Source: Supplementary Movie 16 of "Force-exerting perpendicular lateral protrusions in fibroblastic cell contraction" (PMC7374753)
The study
The authors culture fibroblast-like cells on suspended nanofibre networks, which imitate aligned extracellular matrix and also act as force sensors (a pulling cell bends the fibres). They film the protrusions that cells extend from their sides and test how fibre arrangement affects them.

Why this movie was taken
It shows a cell attached to nine aligned fibres, more than in the three-, four- and five-fibre measurements; the paper cites it when raising fibre density as a subject for further study. The cell is a human mesenchymal stem cell, with no treatment stated. Single panel, apparently phase contrast, no fluorescent marker. The thin dark horizontal lines are the fibres; in the methods these are fibronectin-coated polystyrene, about 250 nm wide and 8-10 µm apart. The printed clock runs from 0 to 2954 with no unit, most likely seconds (the legend says hours:minutes:seconds). Scale bar 20 µm.

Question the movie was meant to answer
What shape does a cell on many parallel fibres take, and what do its edges and the fibres do over time?

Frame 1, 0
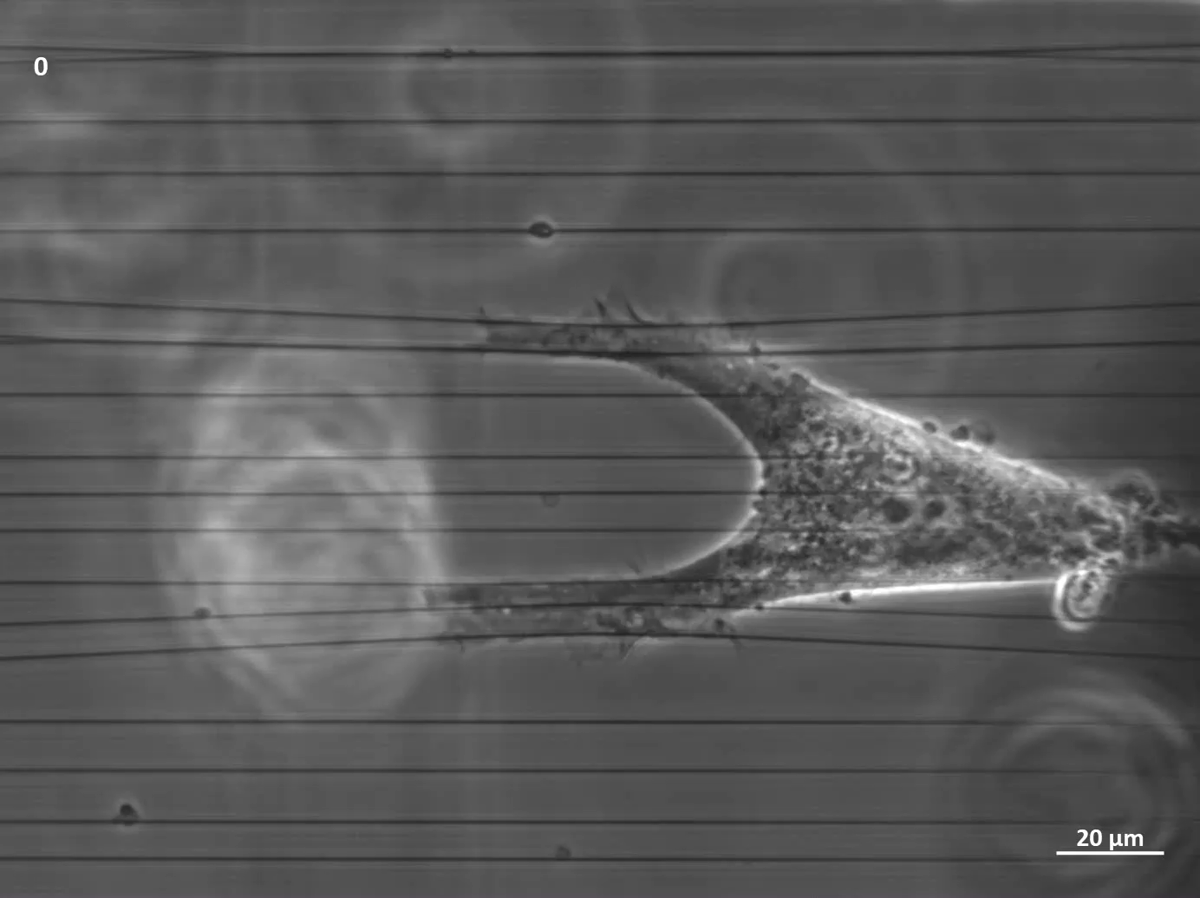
This human mesenchymal stem cell is stretched across nine suspended fibres and is already pulling them together. The outermost fibres bow toward the cell where its two arms grip them, while the middle fibres stay nearly straight. Integrins bind the fibronectin coating and couple it to actin, and myosin II tensions the actin; because the fibres flex, their deflection reports the net inward force.

The cell is forked: two thin arms run along the outer fibre groups, joined by a smooth concave edge that crosses the middle fibres. An unsupported edge under tension normally curves inward between its anchors, probably along a contractile actin bundle, which is not labelled here. The thick, granular body holds organelles and vesicles, and two dark spots within it may be nucleoli. It narrows to a tail at the opposite end, so the arms are probably the front, though one frame cannot show direction.

Short spikes project from the outer sides of both arms into the gaps toward the next fibres. In the wider study, such perpendicular lateral protrusions can reach a neighbouring fibre, attach and pull it in. The movie can now test whether these spikes mature or retract, whether the concave edge moves, and whether fibre bending grows, holds or relaxes.

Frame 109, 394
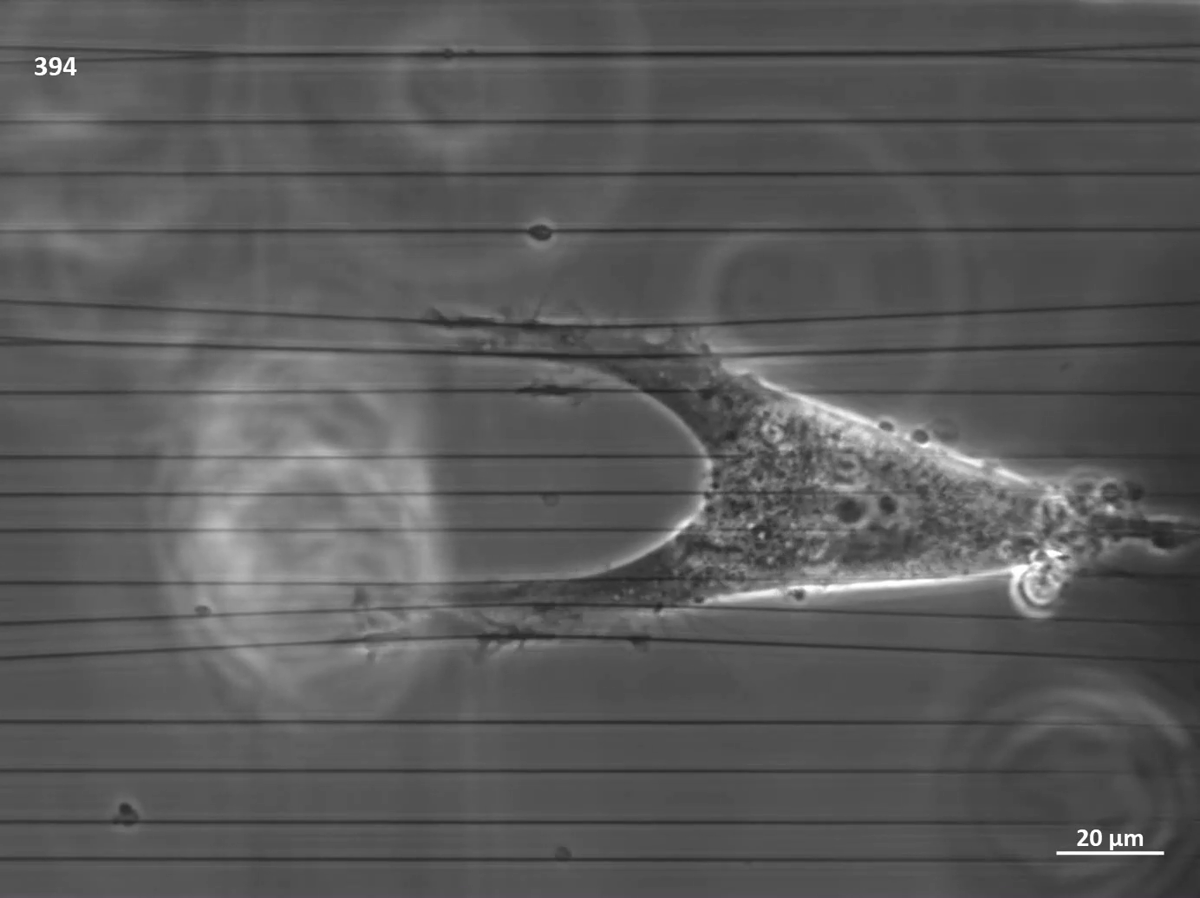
The cell is crawling along the fibres toward its two arms, which confirms that they are its front, and its upper arm has caught and begun to pull a third fibre. The concave edge, paired dark nuclear spots and rear neck follow by about 8-10 µm, while debris on a fibre stays put. The lower tip gains about 14 µm. The upper arm's front first draws back by several micrometres, until about clock 200, then re-extends past its starting point, so protrusion there alternates with retraction. Actin assembly and new integrin adhesions probably advance the tips while myosin tension draws up the body and tail.

The outer fibres remain bowed by a similar amount, so the cell moves without visibly relaxing its inward pull, presumably by renewing adhesions.

Spikes on the arms' outer sides come and go without reaching the next free fibre. On the upper arm's inner side, a faint sheet with spikes reaches across to the nearest inner fibre around clock 290-330, spreads along it as a dark patch, and within about a minute bends it some 0.8 µm toward the arm. The neighbouring middle fibre does not move. This side protrusion is therefore a load-bearing attachment, most likely adhesion followed by contraction.

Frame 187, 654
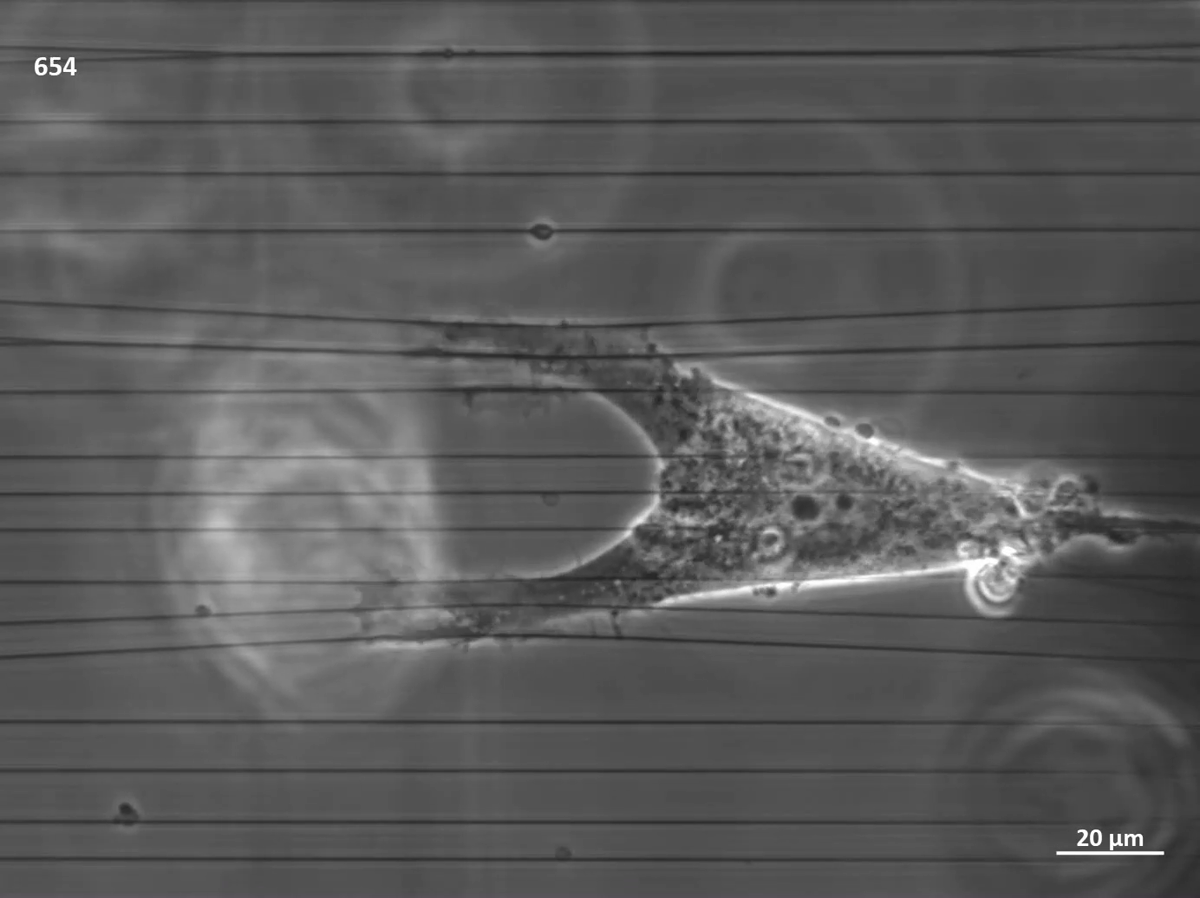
The cell body is now catching up with its front. The concave edge, nuclear spots and rear neck all move forward by about 8-9 µm, at close to 2 µm per minute against 1.4 before, while the two arm tips fluctuate without clear net advance. The arms therefore shorten. Probably the tip adhesions hold while actomyosin tension hauls the body toward them and rear adhesions let go; stalled actin assembly at the tips could also contribute. Round blebs stay at the neck as it advances, perhaps where contraction raises local pressure.

The outer fibres keep nearly the same bow, so inward pull is maintained as the body moves between the arms.

Lateral spikes keep turning over on the outer sides. On the upper arm's inner side the contact is renewed: the dark patch fades, then a thin sheet spans from the arm to the inner fibre farther forward, with a short fringe beyond it. The inner fibre stays bent toward the arm throughout, easing from about 1.0 to 0.7 µm while the patch is hard to see and returning to about 0.9 µm as the sheet forms. The attachment is therefore remodelled without being lost, and the arm keeps pulling a third fibre.

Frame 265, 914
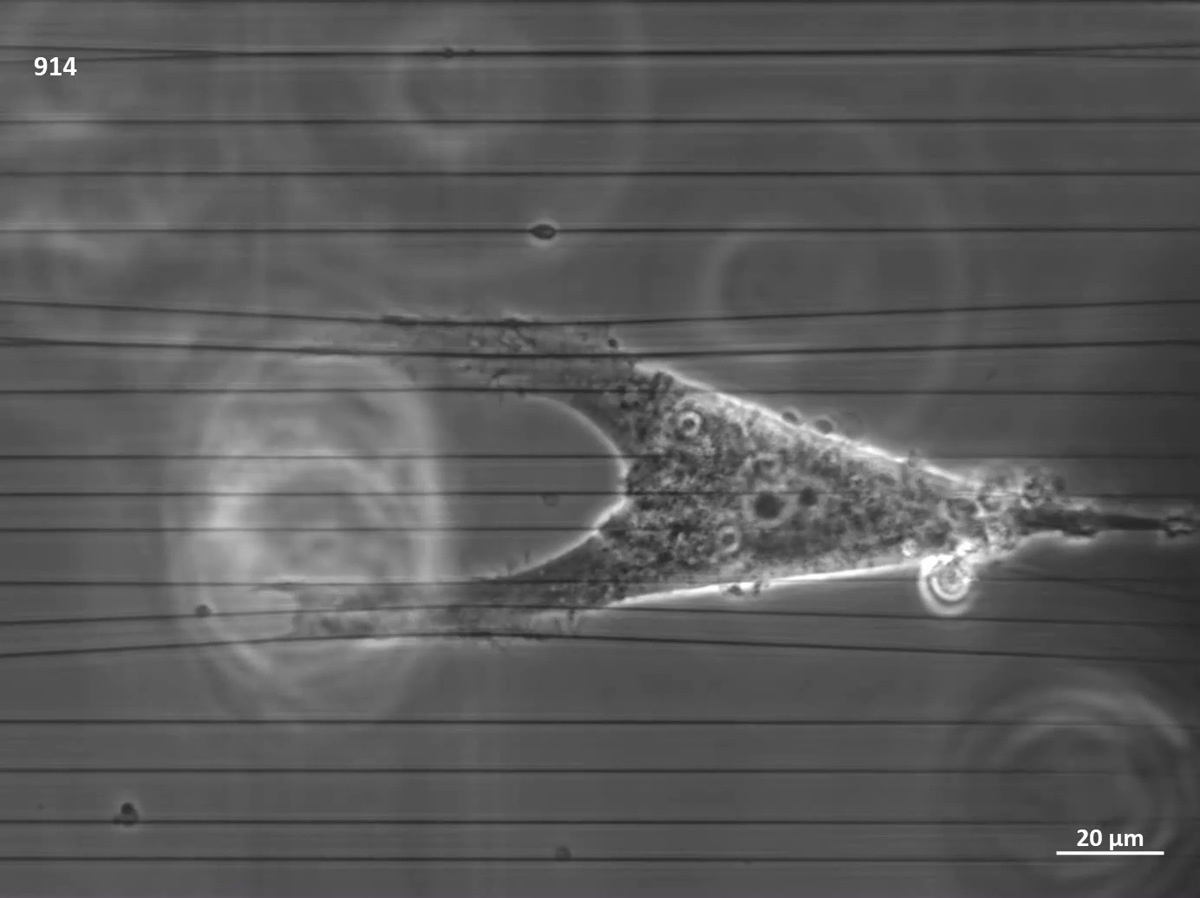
Both arms are extending again while the body keeps crawling forward. The lower tip gains about 12 µm or more, and the upper arm sends a thin process roughly 20 µm along its second fibre, with less gain on the outermost one. The concave edge, nuclear spots and rear neck advance steadily by about 7-9 µm. The body-led phase was therefore temporary: tip extension and body hauling seem loosely coupled, probably because actin assembly and new adhesions come in bursts while actomyosin pulls more continuously.

As the neck moves on, the tail is drawn into a narrow, beaded strip along the middle fibres; whether it is anchored farther back cannot be seen.

The upper arm widens onto the inner fibre: the fringe gives way to a broader sheet filling the gap. The fibre's bend toward the arm grows to about 1.2 µm and then eases to about 1.0 µm, and its peak moves forward with the contact. A twine-like contact thus seems to mature into a spread, force-bearing extension.

Spikes of up to about 8 µm rise from the upper arm's outer side and are short again by the end. The next free fibre lies about 18 µm away, so they do not bridge. The outer fibres stay similarly bowed, so net inward pull is sustained.

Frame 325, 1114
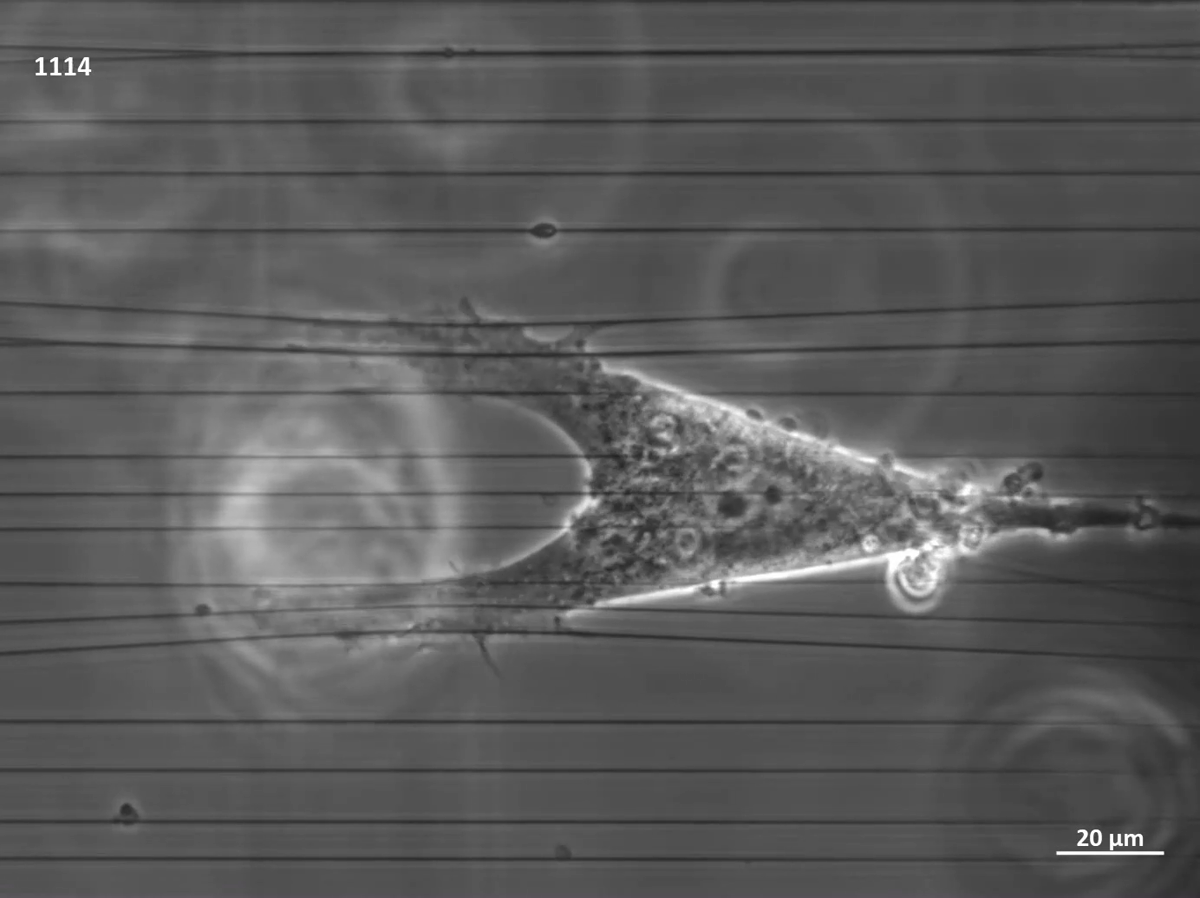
The cell keeps crawling, and the two arms now behave differently. The upper arm spreads forward along its outermost fibre by roughly 13 µm, catching up with the faint tip on the second fibre, while the lower arm shows no clear tip gain. The concave edge, nuclear spots and neck each advance about 6-7 µm, supporting steady body hauling with burst-like extension at each tip.

At the upper arm's rear, the thin sheet between the two outer fibres now ends in small concave scallops. The membrane is probably retracting between adhesions that still hold it to the fibres.

The beads in the visible tail strip move forward about 6-7 µm with the neck. That stretch is being dragged, so any firm anchor must lie farther back.

One spike below the lower arm grows to about 9 µm, still well short of the next free fibre about 16 µm away. The outer fibres' bow is unchanged, but the inner fibre held by the upper arm relaxes from about 1.0 to 0.5 µm although membrane still spans the gap. Load on this inner attachment therefore rises and falls separately from the main grip, perhaps as individual adhesions there let go.

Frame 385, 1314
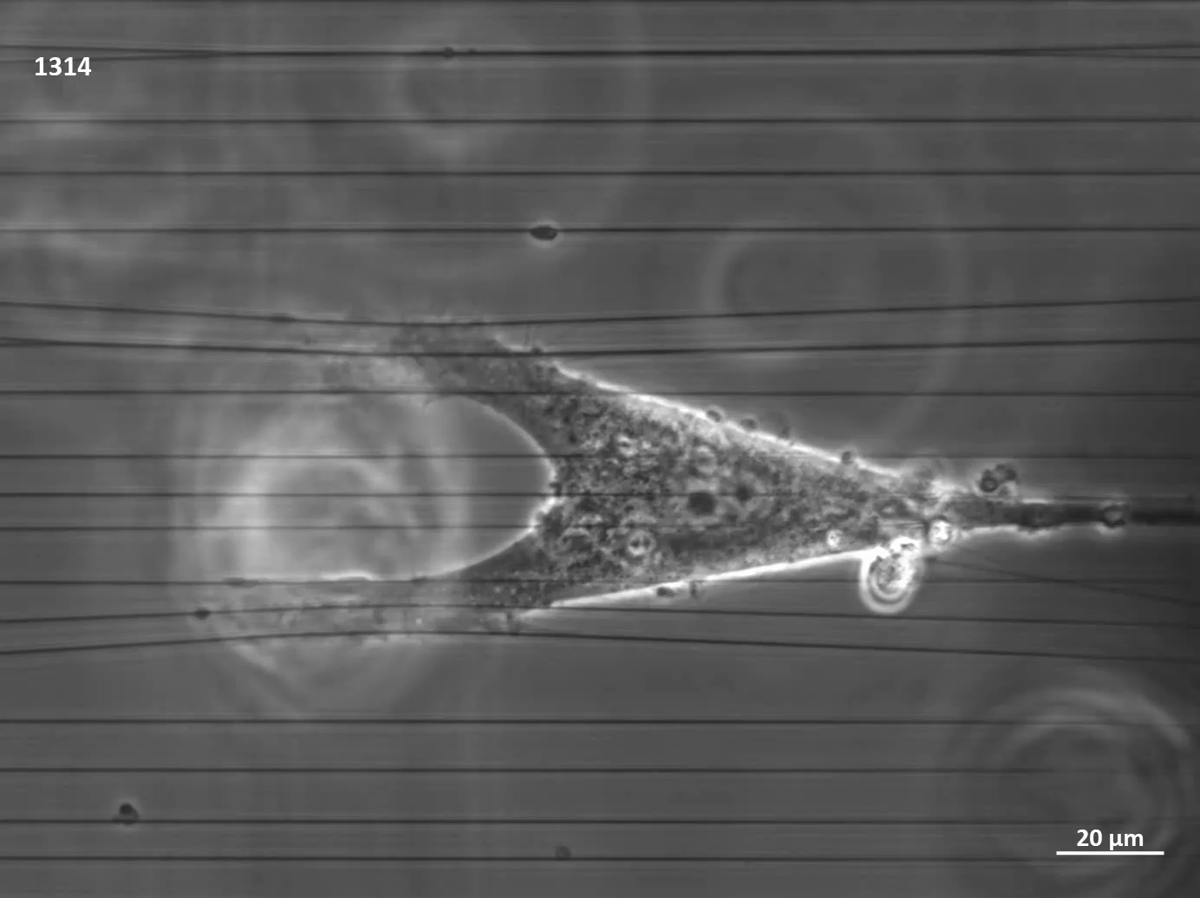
The cell is letting go at its rear corners while the body keeps gliding forward. Early in the interval, the scalloped sheet behind the upper arm disappears. Its trailing edge on the outermost fibre ends up roughly 15 µm farther forward, well beyond the body's advance. This supports the earlier idea that a few adhesions were holding the membrane; they probably failed under tension and the sheet recoiled. The lower arm's rear corner advances about 7 µm.

The concave edge, nuclear spots, neck and tail beads each move about 5-6 µm, so the body and visible tail travel almost as one unit. Neither tip gains clear ground, although a halo obscures this area. The lower arm ruffles, and a bright-edged bulge appears along its innermost fibre, probably renewed actin-driven spreading.

The long spike below that arm collapses early without reaching another fibre. The outer fibres stay similarly bowed despite the rear release, so the remaining adhesions probably carry the load.

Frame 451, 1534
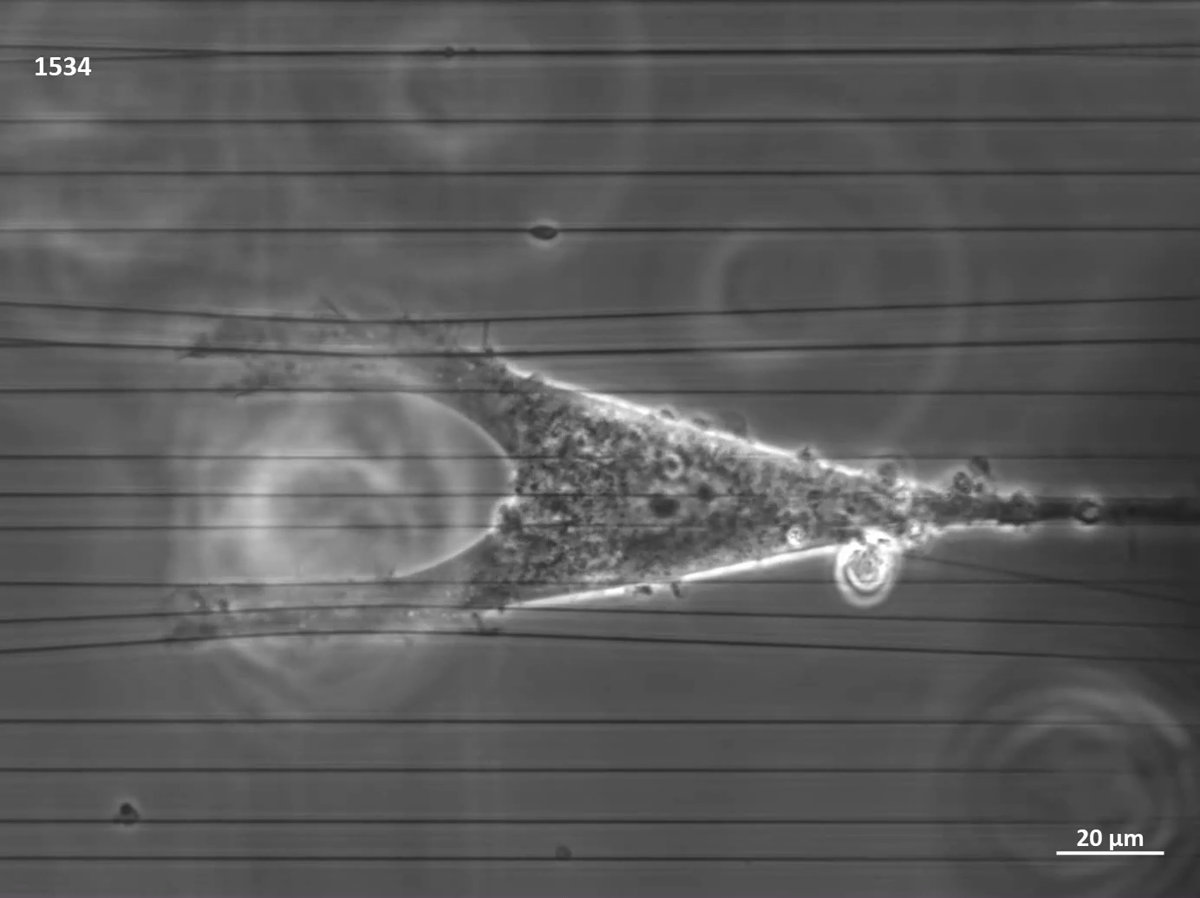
The cell has entered another burst of front extension, this time mostly in the upper arm, and it is pulling harder on its inner fibre. From a faint end at clock 1314, the arm spreads forward by roughly 16-20 µm along its outer fibre pair, with a ragged fringe also along the next fibre inward. The lower arm ruffles first, then gains only a few micrometres, so each tip still seems to extend on its own schedule, probably through local actin assembly and new adhesions.

That inner fibre's bend toward the arm rises from about 0.6 to over 1 µm within the first two minutes and then holds, peaking where the new fringe sits. The new contact therefore bears load soon after it forms.

The concave edge advances about 9 µm and the nuclear spots about 7 µm, but the neck blebs and tail beads move only 4-5 µm, so the body stretches by several micrometres. Probably the tail's remaining adhesions, or its own stiffness, resist the forward pull; the tail strip now fills the gap between two middle fibres.

The lower arm's bright bulge does not persist, and short outer spikes on the upper arm remain far from the next free fibre. The outer bowing is nearly unchanged.

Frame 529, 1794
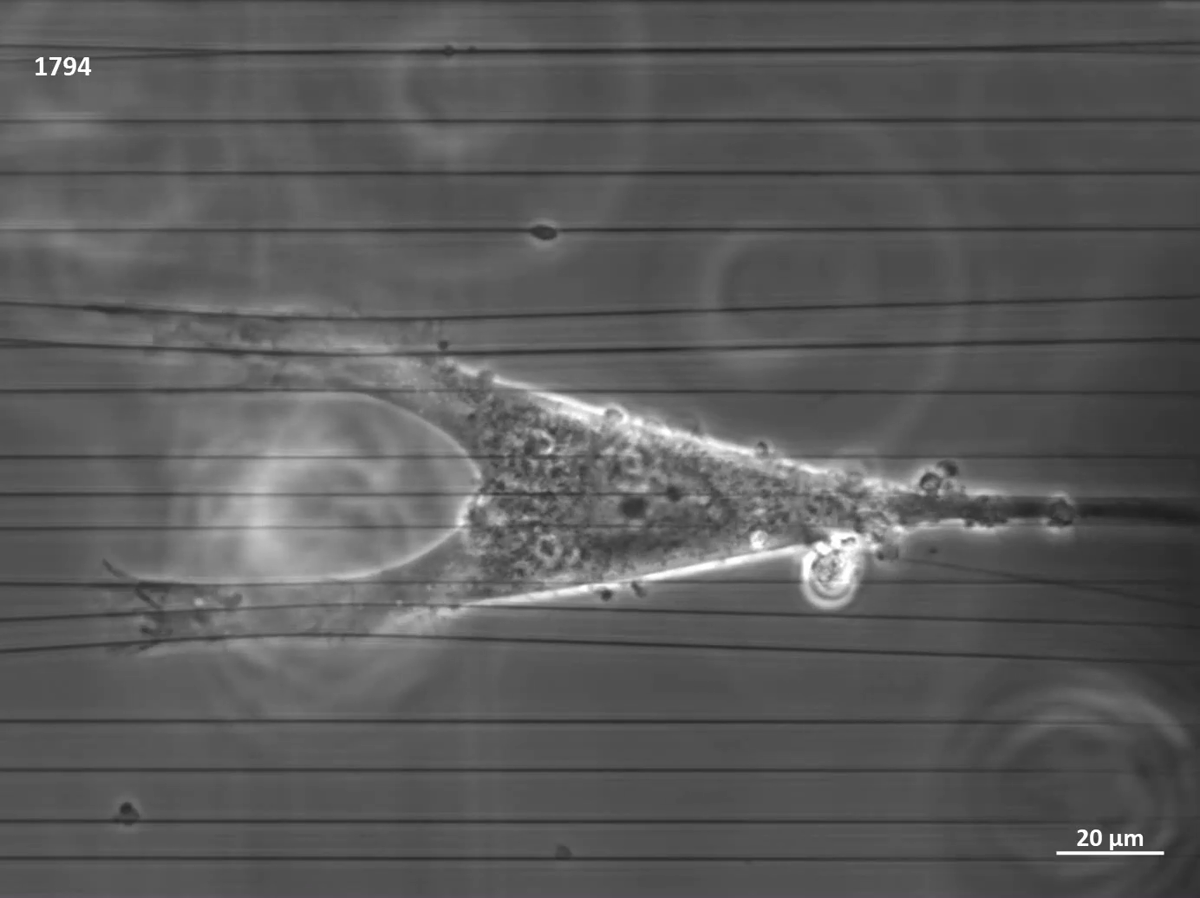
The cell now extends both arms in the same late burst while its body keeps gliding forward, so the tips are not always on separate schedules. After little net gain, the upper arm advances by roughly 15-20 µm, thinning along its outermost fibre. The lower arm gains about 10 µm and its tip splits into dark, finger-like projections. One crosses the innermost fibre of that group into the gap between the arms but does not visibly reach the next fibre. Actin bundles probably push these fingers out.

The concave edge, nuclear spots and neck advance by about 6 µm and the tail beads by about 5 µm, so the body's earlier stretch is no longer growing. The lower arm's rear margin peels off its outermost fibre, leaving a bright oblique edge, probably as old adhesions fail under tension.

The upper arm's outer spikes have mostly gone without bridging. The outer fibres stay similarly bowed, consistent with load passing to adhesions farther forward.

